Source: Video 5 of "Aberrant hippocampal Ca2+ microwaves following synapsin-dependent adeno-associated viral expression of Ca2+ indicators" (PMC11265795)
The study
The authors inject viruses (AAV) carrying genetically encoded calcium indicators into the mouse brain, image the labelled neurons through a window by in vivo two-photon microscopy, and examine the recorded calcium activity for different indicators, virus doses, expression times, brain regions and laboratories.

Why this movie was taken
It is the example of a red indicator, R-CaMP1.07, recorded in Zurich, to set beside GCaMP recordings from other institutes. The mouse is a mature (~5 months) wild-type C57BL/6, about 10 weeks after virus injection into CA1. The indicator is driven by the synapsin promoter (neurons) and gets brighter when calcium rises. Single greyscale panel, hippocampal CA1, around 100 µm below the hippocampal surface (stratum pyramidale, the cell body layer). Field about 200 x 200 µm. Excitation 960 nm, acquired at 30.88 frames/s; the movie plays at 5 times acquisition speed. No clock or scale bar is printed; the real time between the file's frames is not certain.

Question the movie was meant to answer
What does calcium activity in CA1 look like over time with this indicator, in single cells and across the field?

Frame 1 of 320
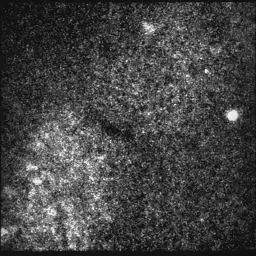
This is the pyramidal cell layer of hippocampal CA1, where tightly packed excitatory neurons and scattered interneurons carry R-CaMP1.07 under the synapsin promoter. When a neuron fires, voltage-gated channels admit calcium, the indicator brightens, and the signal decays over hundreds of milliseconds or more as pumps and buffers clear it. CA1 activity is normally sparse: single somata flash separately, or scattered sets of cells fire together, without neighbouring cells necessarily joining in. The recording asks whether activity follows that pattern ten weeks after virus injection.

At the start, most somata are dim and barely separable, as expected of quiet cells holding an indicator that is faint at low calcium. A territory roughly 70 by 110 µm is brighter, both in a few soma-sized spots and in the diffuse signal between them, with a weaker haze across the tissue diagonally opposite. The territory could be a calcium rise shared by neighbouring cells and their processes, or simply denser expression or a tilted layer; only change over time can decide. One isolated cell, about 9 µm across, is saturated with no dark nucleus, so it is either very active or, probably, overfilled with indicator and unhealthy. The dark streak mid-field is perhaps a blood vessel.

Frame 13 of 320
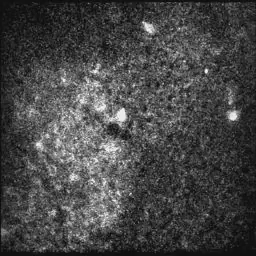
A calcium rise is travelling through neighbouring cells of the pyramidal layer. The bright territory's front advances about 30 to 40 µm into previously dim tissue and its flank edges toward the dark vessel-like gap, while somata at its rear dim. That shift argues against the earlier alternatives of denser expression or a tilted layer. A slight focus change may have altered the gap's outline, but steady landmarks stay in place.

As the front passes the gap, one cell beside it switches from dim to near-saturated within a few frames and stays bright, while nearby somata brighten more modestly. Some recruited somata are rings with dark nuclei, so the indicator is still cytosolic there. The diffuse signal between them suggests that dendrites and axons take part.

Sparse CA1 firing would not normally recruit adjacent cells in sequence. Local excitation, or potassium or glutamate build-up, could pass it on, but calcium signal alone cannot tell. The isolated saturated cell stays bright independently of the front, still consistent with overfilling.

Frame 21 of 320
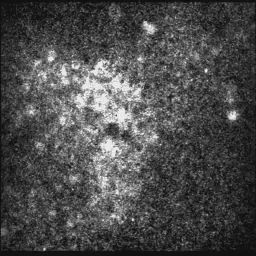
The calcium wave is intensifying as it moves through the pyramidal layer. Just beyond the cell that lit first beside the gap, somata brighten one after another. Separate rings with dark nuclei join into a near-saturated cluster about 50 by 40 µm, as the signal between them rises too. Each cell builds up over several frames and stays bright, suggesting sustained firing or prolonged depolarization rather than brief single transients, though indicator decay would also prolong the signal.

The front creeps on by roughly 15 to 25 µm and passes both sides of the gap, so that structure does not stop it. Behind it, the formerly bright tissue dims while a few somata linger. Neurons there are lowering their calcium, so this is a travelling band rather than excitation that keeps filling the field. Recruitment is weaker and more diffuse on the gap's far side, perhaps because excitability or expression differs locally. The isolated saturated cell, still well clear of the wave, has begun to dim, as a neuron clearing calcium would and a permanently overfilled one would not.

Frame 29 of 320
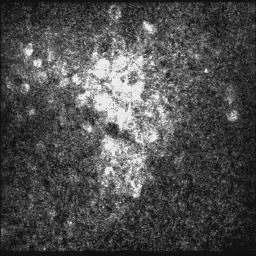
The calcium wave is still recruiting pyramidal-layer cells while its rear shuts down, so the active zone becomes more intense and more sharply bounded. The saturated cluster grows to about 55 by 55 µm as somata along its leading flank fill in one after another, and diffuse signal spreads another 15 to 20 µm ahead. Within it, a soma-sized dark spot is gradually encircled, probably a poorly labelled cell or a large nucleus.

Across the gap, cells that lagged now brighten too, while the tissue behind them dims, so the weaker recruitment noted earlier was partly a delay. The gap's edges stay dark, as a vessel would.

Several separate somata behind the cluster, and a ring-shaped one well beyond its side, also brighten. These cells may be firing independently, or responding through synapses outside this plane. The small isolated cell far ahead fades and shows a darker interior, which weakens the overfilling idea: at least part of its signal was probably calcium.

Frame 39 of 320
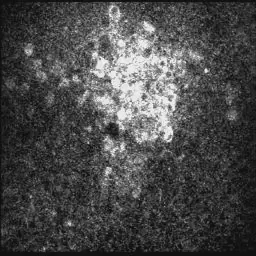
The calcium wave recruits a new block of pyramidal cells ahead of it while much of the tissue it crossed recovers. Its leading edge advances another 20 to 25 µm. The new cells brighten progressively into a honeycomb of cytosolic rings around dark nuclei, ending at a fairly sharp border with tissue that is still quiet. A ring at the forward corner brightens last. Cell-by-cell recruitment with little spread beyond the border suggests a local relay, such as synaptic excitation or extracellular potassium, rather than one input shared by the field.

The dark spot encircled earlier has largely filled in, so it was probably late-recruited cells rather than a poorly labelled cell or one large nucleus. Beyond the gap, the weaker arm fades without advancing, and scattered cells at the rear dim too. These cells are clearing calcium, presumably as firing wanes. Only the round part of the gap stays dark, still vessel-like.

The separate ring cell beyond the wave's side sharpens and brightens, while the isolated cell ahead fades further, supporting a decaying calcium signal.

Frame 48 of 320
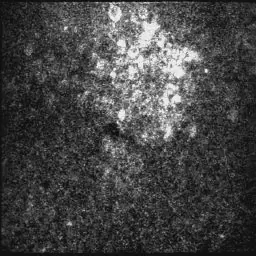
The calcium wave is breaking up: neurons in its core are recovering while cells along its forward and side margins take over. The block near the gap that had been a saturated honeycomb fades over this interval into a grainy, intermediate signal. Recovery sweeps through from the rear, so these cells are probably falling silent and pumping calcium out, with slow indicator decay leaving the residue.

The forward border gains less than 10 µm along most of its length, so it has nearly stalled, although a knot of somata there saturates. On the side flank, a clump about 15 µm long fills in, the separate ring cell brightens until its interior is nearly full, and another ring appears beside it. In cultured cells R-CaMP1.07 stays in the cytoplasm [PMC3393713], so the filling more likely comes from saturation and from bright cytoplasm above and below the nucleus than from calcium entering it. One soma also lights beyond the forward corner, whose own ring dims.

The cell beside the gap outlasts its neighbours, so recovery time differs between cells. The weaker arm and the isolated cell ahead keep fading.

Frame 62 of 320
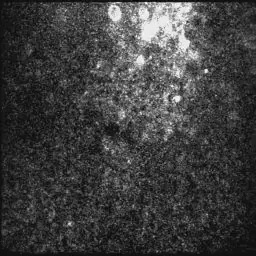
The calcium wave has not simply broken up, as I suggested earlier; it has turned along its side flank. The small clump there becomes the new core, first growing denser and then joining newly bright somata, until an almost continuous saturated zone about 40 µm wide reaches the field edge. The cells at its far corner fill in last. The wave may continue beyond the edge, but we cannot see it.

Meanwhile the old core keeps recovering. The cell beside the gap loses its signal early and the knot at the former forward border fades later, so recovery broadly follows recruitment order. The wave advances into cells not yet engaged while spent tissue stays quiet, perhaps because inhibition, depolarization block or ion imbalance leaves it refractory.

Two somata stay bright amid dimming neighbours, suggesting continued firing or slower calcium clearance. The two flank ring cells also remain bright, the second filling further, which fits prolonged elevation more than brief transients.

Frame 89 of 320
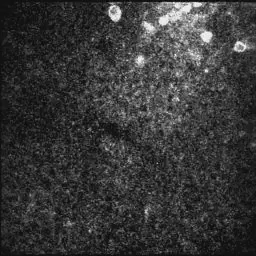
The wave is draining out of the visible pyramidal layer, and isolated cells now supply much of the remaining strong signal. Its core recovers from the inner margin toward the field edge. The inner corner fades first, then the large confluent mass breaks up, leaving a chain of bright somata about 45 µm long. The spent core behind settles into weak haze without reigniting, consistent with refractoriness, though lack of drive would look the same.

Recruitment has become sparse. About 15 µm beyond the former far corner, one soma switches on abruptly and stays saturated. Later a ring cell with a dark nucleus lights roughly 27 µm farther out, while tissue between them remains dim. These could be outliers reached by synapses, or independently firing cells.

Recovery is uneven too: the first flank ring stays bright while its neighbour fades, and of the two lingering somata, one decays and the other persists. Cells evidently differ in firing duration or calcium clearance.

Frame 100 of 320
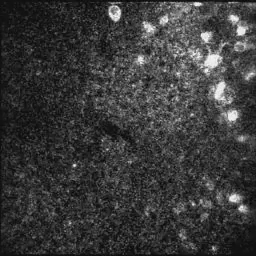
The wave has not simply drained away: a sparser recruitment continues from its last core along the adjoining side of the pyramidal layer, so the two "outliers" I described were probably its first members. Strong signal never lapses in between, so what I call the second wave may be the first one moving on, partly out of view. A soma about 20 µm from the first outlier lights within a few frames and saturates. The thin curved process beside it, probably its dendrite, brightens too, so calcium rises there as well as in the cell body.

Somata then light over most of that side, about 150 µm, with dim tissue between many of them. One, some 45 µm away, is the isolated cell that was saturated at the start; it had decayed to background and now saturates again within about six frames. Its brightness was therefore calcium, not overfilling. It precedes an elongated cell lying nearer the first soma, and a separate group appears still farther off, later gaining weaker members toward the field's interior. This order does not fit strict neighbour-to-neighbour relay. Probably a broad front is entering from outside the field or plane, or synapses are engaging distant cells nearly together.

The early outlier ring and the chain in the old core are clearing calcium. The spent core shows no renewed recruitment despite active neighbours, which modestly favours refractoriness.

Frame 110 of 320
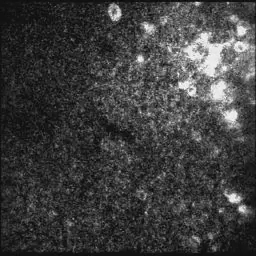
The scattered second recruitment is condensing into a local wave that spreads inward from the side of the pyramidal layer. The saturated cell with the curved process merges first with newly bright neighbours into a mass about 25 µm long, and the elongated cell fills out. Ring cells on their inner side then build up over several frames, one group about 15 µm away and a separate pair nearly 30 µm away. Distant somata were engaged first and the gaps are now filling, so broad synaptic drive followed by local excitation or potassium build-up is plausible.

The early outlier ring, which had dimmed, brightens again, and the first outlier fades and then begins to rekindle. These cells can therefore be driven again soon after a calcium rise, so any refractoriness is not uniform, although the old core near the gap remains quiet.

Recruitment is not growing everywhere: in the far group two somata persist while several weaker members fade. The isolated cell from the start of the movie stays saturated in its second episode.

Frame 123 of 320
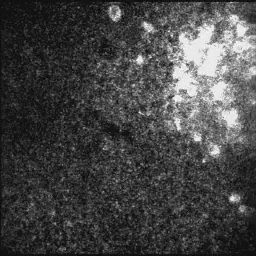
The second wave is now recruiting locally: neurons next to already active cells join in until separate groups almost merge. The main mass thickens along its inner side to about 33 by 40 µm. The inner ring pair fills within a few frames and then gains neighbours toward the mass, forming a saturated cluster about 25 µm long. Diffuse signal between cells rises too, probably from their processes, although out-of-focus somata would add to it. This infilling fits local excitation or potassium build-up. On the inner flank, one of the two somata that had lingered after the first wave, and then dimmed, lights strongly again, so the wave is reaching cells the first one used.

Contact does not explain every recruit. Two somata about 30 µm ahead of the nearest saturated cell brighten across dim tissue, the farther one first, before a narrow streak, perhaps a dendrite, lights nearer the cluster. Synaptic drive is probably still skipping ahead.

Far from the wave, an isolated ring cell brightens over about four frames and loses half its signal within the next eight or nine. Tissue crossed by the first wave stayed above half its peak for roughly 25 to 30 frames, so that lasting signal probably reflects sustained calcium rather than slow indicator alone. The far pair keeps dimming, and tissue around the gap stays quiet.

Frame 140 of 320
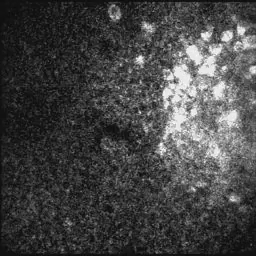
The second wave is turning along its inner margin: neurons there join while those behind recover. Recruitment first fills the inner flank, including rings with dark nuclei that add roughly 8 to 10 µm. It then runs parallel to the border, where a cluster about 20 µm long builds and a soma some 20 µm beyond it lights last. The streak I called a possible dendrite was probably the rim of one of these cells.

The flank stays sharp and stops short of the quiet tissue around the gap. Yet it already overlaps the forward edge of the first wave's core, where cells respond about as strongly as they did some 90 frames ago. The strip beside them, active at nearly the same time in the first wave, does not join. Elapsed time alone therefore does not set the border; uneven recovery or weaker local coupling must contribute.

Further ahead, diffuse signal rises over about 30 µm with few resolved somata, so processes or out-of-focus cells may lead there. The two skip-ahead cells hold their signal while this haze rises around them, so at least the farther one stands out less.

Behind, the confluent mass separates into individual somata as signal between them falls, suggesting that shared activity ends before the most active cells clear calcium. One soma there lights late, so recovery is not uniform.

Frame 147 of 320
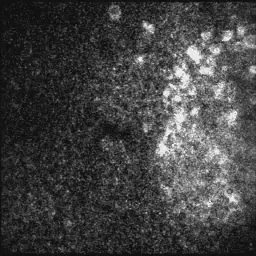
The second wave is now advancing mainly as a diffuse calcium rise, while the cells that led it recover. Grainy signal spreads roughly 20 µm ahead within seven frames, lighting few saturated somata. Axons and dendrites probably carry much of it, or cells above and below the plane do; weakly activated somata would look similar. A soma of the far pair, which had dimmed to about half, rekindles as the haze closes on it and gains short extensions, perhaps its processes. It was lit long before the front arrived and is now driven again, so early activity did not leave it refractory.

Along the inner border, recruitment closes the space between the cluster and the soma that lit last: an oblique strip of cells or processes fills within a few frames, then thins slightly while that soma grows brighter. The border itself holds, though why is still open.

Behind, most confluent somata shrink to dimmer spots or rings as calcium clears. A few, including one large saturated cell, outlast their neighbours, suggesting continued firing or slower clearance.

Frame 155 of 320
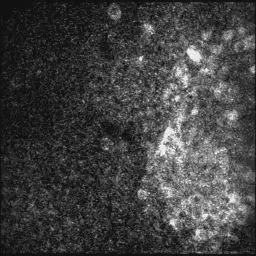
The second wave keeps moving through the pyramidal layer, and part of its diffuse front now resolves into cells. The forward edge gains about 15 to 20 µm, and rings with dark nuclei emerge within and just behind it. At least some of the haze I attributed mainly to axons and dendrites was therefore weakly activated somata, although processes between them probably still contribute. These rings stay well below saturation, so calcium rises less per cell here than in the earlier cores, or expression is lower.

The inner border is less fixed than I described. Haze crosses it by roughly 8 to 10 µm, and a ring cell about 15 µm outside lights over a few frames. This is the ring that flashed alone some 40 frames earlier, so a cell can fire by itself and later be recruited. Beside the oblique strip, which has barely dimmed, neighbouring cells on its inner side light up and widen it into a saturated wedge about 20 µm long, so local recruitment continues behind the front.

At the rear, most somata dim as calcium clears, while the large saturated cell persists almost alone, probably still firing or clearing calcium slowly.

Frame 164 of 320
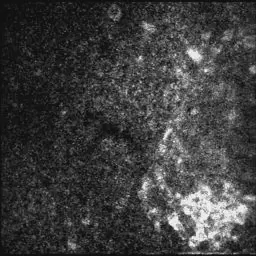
The second wave intensifies its forward core instead of advancing much farther. Neurons already weakly active there build up over several frames into a saturated honeycomb about 50 µm across, with some dark nuclei still resolved. The low calcium I read as a weaker local response was therefore mostly an early stage. Diffuse, modest rises precede strong somatic ones, perhaps because synaptic input or subthreshold depolarization builds before neurons fire intensely, though potassium build-up could produce the same sequence.

Recovery follows closely behind: haze falls over much of the recently crossed tissue, and the wedge-shaped cluster shrinks to a narrow streak with a few spots. The large saturated cell still persists.

The ring cell outside the inner border gains a neighbour beside it, and more somata light between it and the forward core, so the breach there involves several cells and further weakens the idea of a fixed refractory boundary. Two somata also brighten roughly 55 to 70 µm away across dim tissue, either driven synaptically or firing independently.

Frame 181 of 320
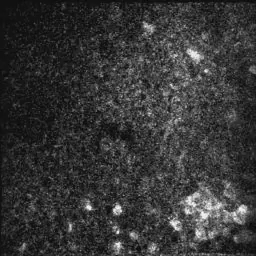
The second wave's forward core peaks and begins to recover, while scattered pyramidal-layer neurons light well beyond it. Core somata merge into near-continuous saturation for about six frames, then fade together into a patchy honeycomb, with a few cells staying bright along its flank. Firing there is probably waning as calcium is cleared.

The cells that breached the inner border fade within about ten frames without becoming a new front, so that recruitment was brief. The two distant somata noted last also dim.

New recruitment follows as the core declines. A soma about 30 µm from the core and another more than 100 µm away brighten early, and several between them switch on later, separated by dim tissue. Strict neighbour-to-neighbour relay cannot produce that order. Synaptic drive, or a front entering from outside the plane, is more likely. Unlike the forward core, little diffuse rise precedes these cells, so they resemble the sparse start of the second wave. Whether the gaps between them will fill is not yet known.

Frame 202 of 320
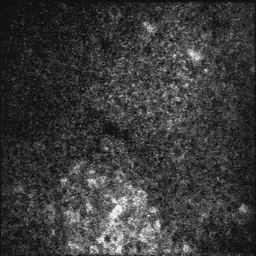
The scattered recruitment has become a dense calcium wave, answering whether the gaps between those cells would fill. Somata between the early recruits light first along the field edge, joining into a band about 70 µm long within roughly ten frames. Neurons then activate progressively inward, and the front gains some 40 µm toward the vessel-like gap. This resembles the earlier sequence: sparse cells first, then a shared rise, as if distant synaptic drive primes tissue that local excitation or potassium build-up then recruits. The start at the edge also fits a front entering from outside the field.

Activity never stopped in between. The band forms next to the previous core while that core is still fading, and lies farther along in the same rotational sense that has carried activity around the gap since the start. This third wave may therefore be the second one moving on, partly out of view. The previous core then clears calcium almost completely, leaving one bright soma, and the new zone's flank facing it recovers while recruitment spreads about 30 µm the other way. That one-way drift is consistent with spent tissue steering the wave, though direction of drive could do the same.

Early recruits differ: one persists inside the new core, gaining a bright neighbour, while another dims before the front arrives. The newest territory is grainy and below saturation, with a few somata resolved, probably an early stage as seen before.

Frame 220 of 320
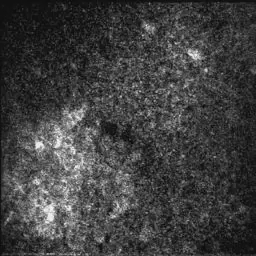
The third wave has come full circle: it sweeps back into the territory that was bright when the movie began, about 215 frames earlier. Over that time the active zone has moved once around the gap region in one rotational sense, without reversing. Those neurons can evidently be recruited again, so activity may be re-entering tissue as it recovers. A chance sequence of separate waves, or a source circulating partly outside the field, could trace the same path.

The front gains roughly 40 µm along and past one side of the vessel-like gap and spreads about as far sideways, while cells at the original field edge and rear flank clear calcium. The elongated saturated pair shrinks to a faint streak. One soma about 30 µm ahead lights abruptly, before the diffuse rise envelops it, another case of a cell leading the bulk front, as synaptic drive would produce.

Tissue bordering the gap, quiet since the first wave, takes part briefly and then dims, so any refractoriness there was temporary. Most of the new territory peaks as grainy, moderate signal, so my reading of that stage as a prelude to intense activity may be too general. The exception is a group beside a dark-nucleus ring, which builds to near saturation. Two distant somata stay bright, apparently independent of this front.

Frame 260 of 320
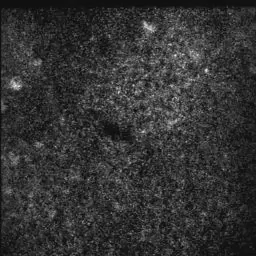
The third wave finishes recruiting and then drains from the pyramidal layer, the quietest the field has been since the movie began. Neurons out to the field edge join in, and within about 13 frames the zone resolves into bright somata and dark-nucleus rings. My view that most of this territory peaks only moderately was therefore premature.

Recovery sweeps the same way: tissue nearest the gap dims first, then the diffuse signal collapses, leaving scattered somata that fade more slowly. Shared input and activity in processes probably end before the most active cells clear their calcium.

A weak haze runs on along that edge, the direction in which a second lap would lead. One soma there lights strongly. Another, about 25 µm away and already recruited by the first wave, lights more weakly. No dense front follows, so either the circulation fails here or it leaves through the edge, and sparse recruitment does not always ignite a wave. Of the two distant somata, one fades and one persists. Steady grainy signal beyond the gap is probably resting indicator.

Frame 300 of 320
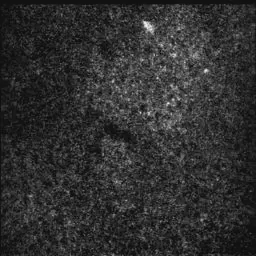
The pyramidal layer has settled into its quietest state of the movie, with no new wave. The soma in the edge haze loses its signal gradually over roughly 20 to 30 frames, its weaker neighbour somewhat sooner, and the haze and remaining scattered somata also fade. That sparse activity therefore did not ignite its surroundings. Because an isolated ring cell earlier lost half its signal in eight or nine frames, the slower decay probably reflects declining firing or slow calcium clearance as well as indicator kinetics.

One elongated cell on the far side of the gap behaves differently, growing brighter and sharper without recruiting a front. It is probably still firing, though a small focus change could add contrast. Near it, one soma-sized spot rises over a few frames and fades more slowly, perhaps an isolated transient.

The grainy territory between that cell and the gap stays steady while active cells recover, strengthening the resting-indicator reading. This is the first real silence: dense activity had passed from one region to the next without a break since the start, so the three waves look like stages of one long episode that has now ended. Why it ended, or whether it merely moved out of view, remains unseen.

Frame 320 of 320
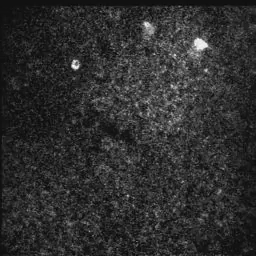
Sparse single-cell activity returns to the quiet pyramidal layer without igniting a wave before the movie ends. A weak haze beyond the gap precedes one soma, which brightens faintly and then saturates within a few frames, so some local input or process activity may have come first. Over the same few frames, a cell almost 100 µm away switches on as a sharp ring, its dark nucleus showing that the indicator is still cytosolic there. The tissue between them stays at resting signal. Shared synaptic drive or coincidental firing could explain the pairing; neighbour-to-neighbour relay could not. Both cells had been recruited by earlier waves, one by the second and one by the first, so having been swept up did not stop them firing separately later.

The elongated cell meanwhile dims a little and blurs, probably as firing wanes and calcium clears, though a small focus shift may contribute.

The later phases of dense activity began with such scattered cells, but other sparse recruits failed to spread, so these could be either. Across the movie, ordinary-looking isolated events coexist with slow travelling activity that circles the field once and recruits most neurons in its path; its cause and origin remain unseen.

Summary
CA1 pyramidal-layer neurons expressing R-CaMP1.07 brighten when calcium rises, normally because firing opens voltage-gated channels, and dim as calcium is cleared. Here, dense calcium rises travel slowly through neighbouring neurons. The first wave is already under way at frame 1, passes the vessel-like gap, saturates blocks of somata by frames 21 to 48, turns along its flank by frame 62 and has mostly drained by about frame 89. A second continues from its corner with scattered somata around frames 89 to 100, condenses by frames 110 to 123, sweeps along one side of the field and peaks in a new core between frames 164 and 181. Beside that core, scattered cells precede a third wave, dense by 202, which re-enters the territory bright at frame 1 by about frame 220 and drains by 260. Activity thus moves once around the field in one rotational sense, and never stops before about frame 250. One re-entrant wave, partly out of view, explains this as well as three waves. The layer then stays quiet, with a few isolated cells active at frame 320.

Local front speed is about 1 to 4 µm per frame (median near 2). The real frame interval is uncertain, but if every acquired frame were kept the median would be about 70 µm/s, and slower if frames were skipped. That is below the 180 to 840 µm/s quoted for potassium waves [PMC5784157], and far below the tens of cm/s of hippocampal seizure discharges [PMC9087744]. Synaptic excitation, potassium or glutamate could still carry the wave; calcium alone cannot tell.

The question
The movie answers this clearly for this field, but only partly for CA1 in general. Single cells show brief rises (an isolated ring around frame 112, half decayed in eight or nine frames), prolonged saturation (frames 123 and 164) and sparse independent activation (frame 320). Across the field, local waves recruit most neurons in their path while tissue elsewhere stays quiet (frames 48, 123 and 202); tissue stays above half its peak for roughly 25 to 30 frames. True silence comes only at the end (frames 270 to 300). This is not the sparse firing expected of healthy CA1. It is not peculiar to the red indicator: the study's wild-type GCaMP6s recording of CA1 (Video 1) also shows compact saturated patches that change place. With one animal and no uninjected or low-dose control, the movie cannot say whether virus or indicator causes the waves, how often they occur, or their exact speed.

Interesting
1. The active zone completes one turn around the gap region in about 220 frames without reversing, and about a quarter of the field is active in both the first and third passes. Spiral waves are reported in disinhibited cortex [PMC10039524]. The order is certain; true re-entry is not, because the path runs off the field edge. A wider field, longer recording and voltage imaging would show whether it circulates.

2. Scattered somata lit before the second and third waves (frames 89 to 100 and 173 to 185), although other sparse recruits did not spread. They may be initiators or early followers of an unseen front. Holographic stimulation or silencing of such cells, with multi-plane imaging, would test it.

3. Refractoriness is temporary and uneven, with moderate confidence. Some first-wave cells were recruited again after about 90 frames at similar strength, while an adjacent strip active at nearly the same time was not. Tissue by the gap joined again only in the third wave, and the isolated cell at frame 1 decayed and then saturated again near frame 97. Paired local stimulation at varied intervals, with voltage or potassium imaging, would separate refractoriness from weak drive.

4. Diffuse signal often rose before somata saturated (frames 147 to 164), perhaps reflecting calcium in processes or out-of-focus cells. Confidence is low. Soma-targeted indicator, volumetric imaging and glutamate sensors would distinguish them.

